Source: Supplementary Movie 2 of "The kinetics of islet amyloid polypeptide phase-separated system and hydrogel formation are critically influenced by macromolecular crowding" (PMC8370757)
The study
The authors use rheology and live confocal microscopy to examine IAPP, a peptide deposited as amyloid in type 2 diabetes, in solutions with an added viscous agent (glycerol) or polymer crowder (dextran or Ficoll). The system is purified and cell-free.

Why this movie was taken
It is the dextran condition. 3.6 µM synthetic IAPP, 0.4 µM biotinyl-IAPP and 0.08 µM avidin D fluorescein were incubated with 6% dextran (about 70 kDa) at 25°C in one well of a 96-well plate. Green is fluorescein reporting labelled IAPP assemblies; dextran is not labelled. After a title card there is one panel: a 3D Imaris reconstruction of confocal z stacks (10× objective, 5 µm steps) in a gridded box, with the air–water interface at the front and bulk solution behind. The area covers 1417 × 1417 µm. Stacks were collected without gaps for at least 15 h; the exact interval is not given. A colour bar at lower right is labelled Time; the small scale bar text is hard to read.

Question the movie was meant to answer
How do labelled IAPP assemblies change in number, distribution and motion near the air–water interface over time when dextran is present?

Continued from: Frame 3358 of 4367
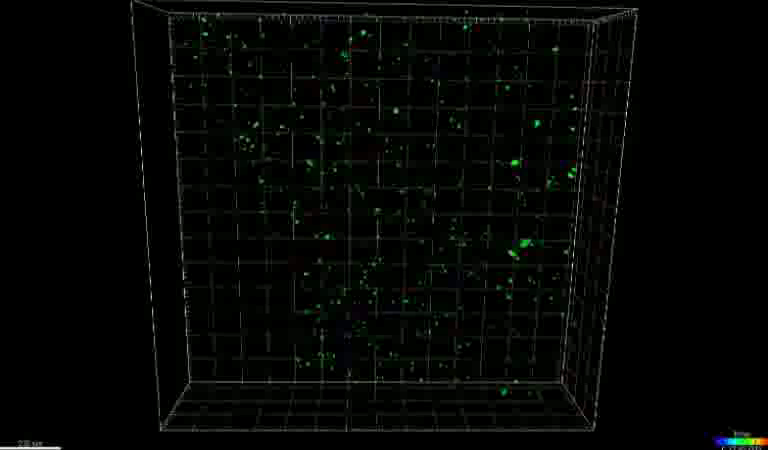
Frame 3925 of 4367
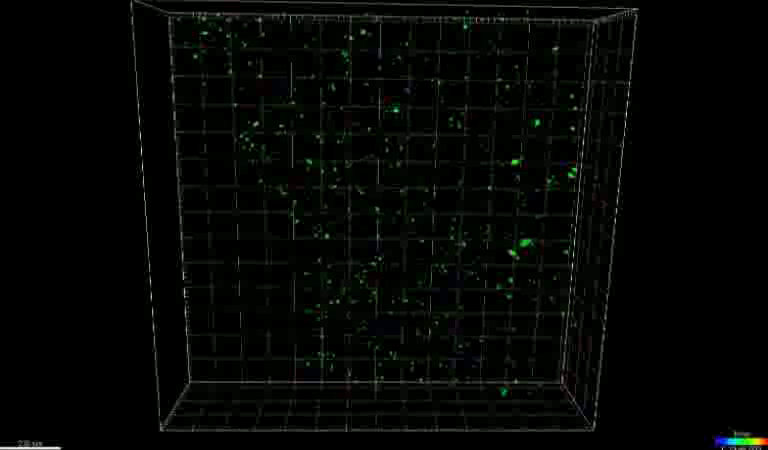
The labelled IAPP population is now close to a plateau: only a few bodies clearly join it, mainly in the upper corner beyond the cluster. Transport has not stopped, because late in the interval one faint body still glides about 350 µm across the upper middle of the volume on the familiar heading, at roughly 35 µm per minute if the movie covers 15 h evenly. Few visible bodies now travel this way, so the plateau probably reflects a dwindling supply of loose assemblies and not a halt in the flow.

An old body in the upper middle gains about a third in signal roughly midway through the interval and keeps it without moving. Recruiting more labelled peptide, or capturing a small assembly below detection, could explain this; no visible partner merges with it. Several small bodies weaken together later, probably through video refresh, so they are poor evidence for dissolution. The compact–diffuse pair keeps its gap, and the other bright bodies hold their sites, extending the case for confinement without coarsening by about two more hours. A gelled or fibril-rich state remains possible but unproven.

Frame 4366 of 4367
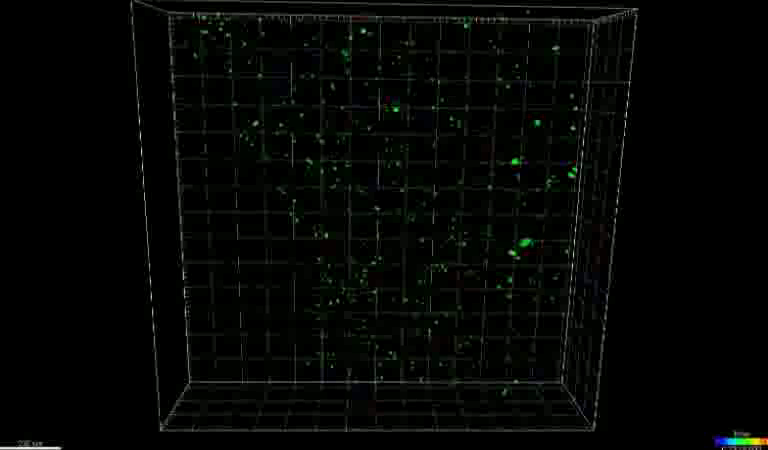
The labelled IAPP population stays near its plateau to the end, with one or two late additions. One small body drifts in from the pair's side and settles in the upper middle of the volume, at about 20 µm per minute if the movie covers 15 h evenly, so delivery by flow lasts almost to the end. The compact–diffuse pair and the bright bodies above it hold their spacing and their signal, which argues against strong bleaching. The body beyond the lower rear edge dims in abrupt steps that match video refreshes, so this is poor evidence for dissolution. The older upper-middle body flickers but ends no dimmer than before.

With dextran, then, visible IAPP assemblies became more numerous largely because bodies formed elsewhere were carried in and lodged, early on in numbers and later only rarely. They stayed small and scattered, without clear merging or coarsening, and bodies that came to rest against each other remained separate for hours. A peptide film, a network or gelled, fibril-rich material may hold them. Because no fusion and rounding was seen, the movie alone does not establish liquid phase separation, nor prove that the bodies sit at the interface.

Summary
IAPP is an amphipathic peptide that can self-associate and, in other work, adsorbs and gels at air–water interfaces (PMC4989184). Dextran should favour compact association but slow transport. Times assume that 15 h spans the movie evenly after the title card. The field begins almost empty, with one faint diffuse body (frame 181). Assemblies then enter from one side and glide across the field, at tens of micrometres per minute over distances up to several hundred micrometres, slow down, and lodge. This is flow, since diffusion would move a 5 µm body only about 10 µm in the same time. Arrivals are frequent up to about frame 1300 (4 h), about a third as common afterwards, and rare after about frame 3360 (11 h). Most newcomers reach full brightness within minutes, so delivery of ready-made assemblies explains most of the increase, with growth in place a smaller part. Bodies that have lodged creep slowly by roughly 10–40 µm over the whole movie, more on the cluster's side and in a different direction from the pair's side. Such uneven creep is not stage drift alone and suggests that whatever holds them deforms. I saw no clear merging or coarsening.

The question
The movie answers this partly. Visible labelled assemblies rise from a few to well over a hundred small, scattered bodies (compare frames 313, 921, 1529 and 3361), while the number of bright ones levels off by about frame 1225 (4 h); compression makes exact counts unreliable. Motion falls into two kinds: fast, one-way travel of incoming bodies, and near-stillness once they settle. Contact was tested at least twice. A small body landed against the compact one around frame 537, and another formed a doublet at the box edge around frame 370; both stay distinct to the end, which argues against rapid liquid fusion, although coarse resolution could hide a gap. Depth is not clear from one viewing angle, so the movie cannot show which bodies occupy the interface, and it cannot establish liquid phase separation. It contains no dextran-free control. The paper's glycerol movie fills with many more visible bodies, but display settings may differ. Its second dextran movie shows dense patches of assemblies that drift and gather, so sparse, settled bodies are not the only outcome with dextran.

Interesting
First, the diffuse body becomes brighter and better defined, roughly doubling its signal between frames 625 and 2449 (about 1.6 to 8 h), while the compact body beside it stays nearly level. It may recruit peptide or condense from a loose cloud, or move into better focus. Confidence is low to moderate. Raw stacks and photobleaching recovery would test this.

Second, incoming bodies slow and stop among others that are already still, although liquid moves past them. A peptide film or gel may capture them, or the flow may be confined to another depth. Nearly all settled bodies project inside the box's rear outline, which would fit a layer deeper than the front, although the box's geometry could mislead. Confidence is low to moderate. Side views with a reflection signal for the interface, and tracer beads that do not bind peptide, would decide.

Third, settled bodies are scarce in the lower corner on the cluster's side, the part farthest along the arrivals' heading. Bodies may be captured before they reach it, so the pattern may record flow and capture rather than where IAPP nucleates. Confidence is low to moderate because compression alters faint points. Tracking every arrival in raw stacks, with a thioflavin T signal for amyloid, would test this.

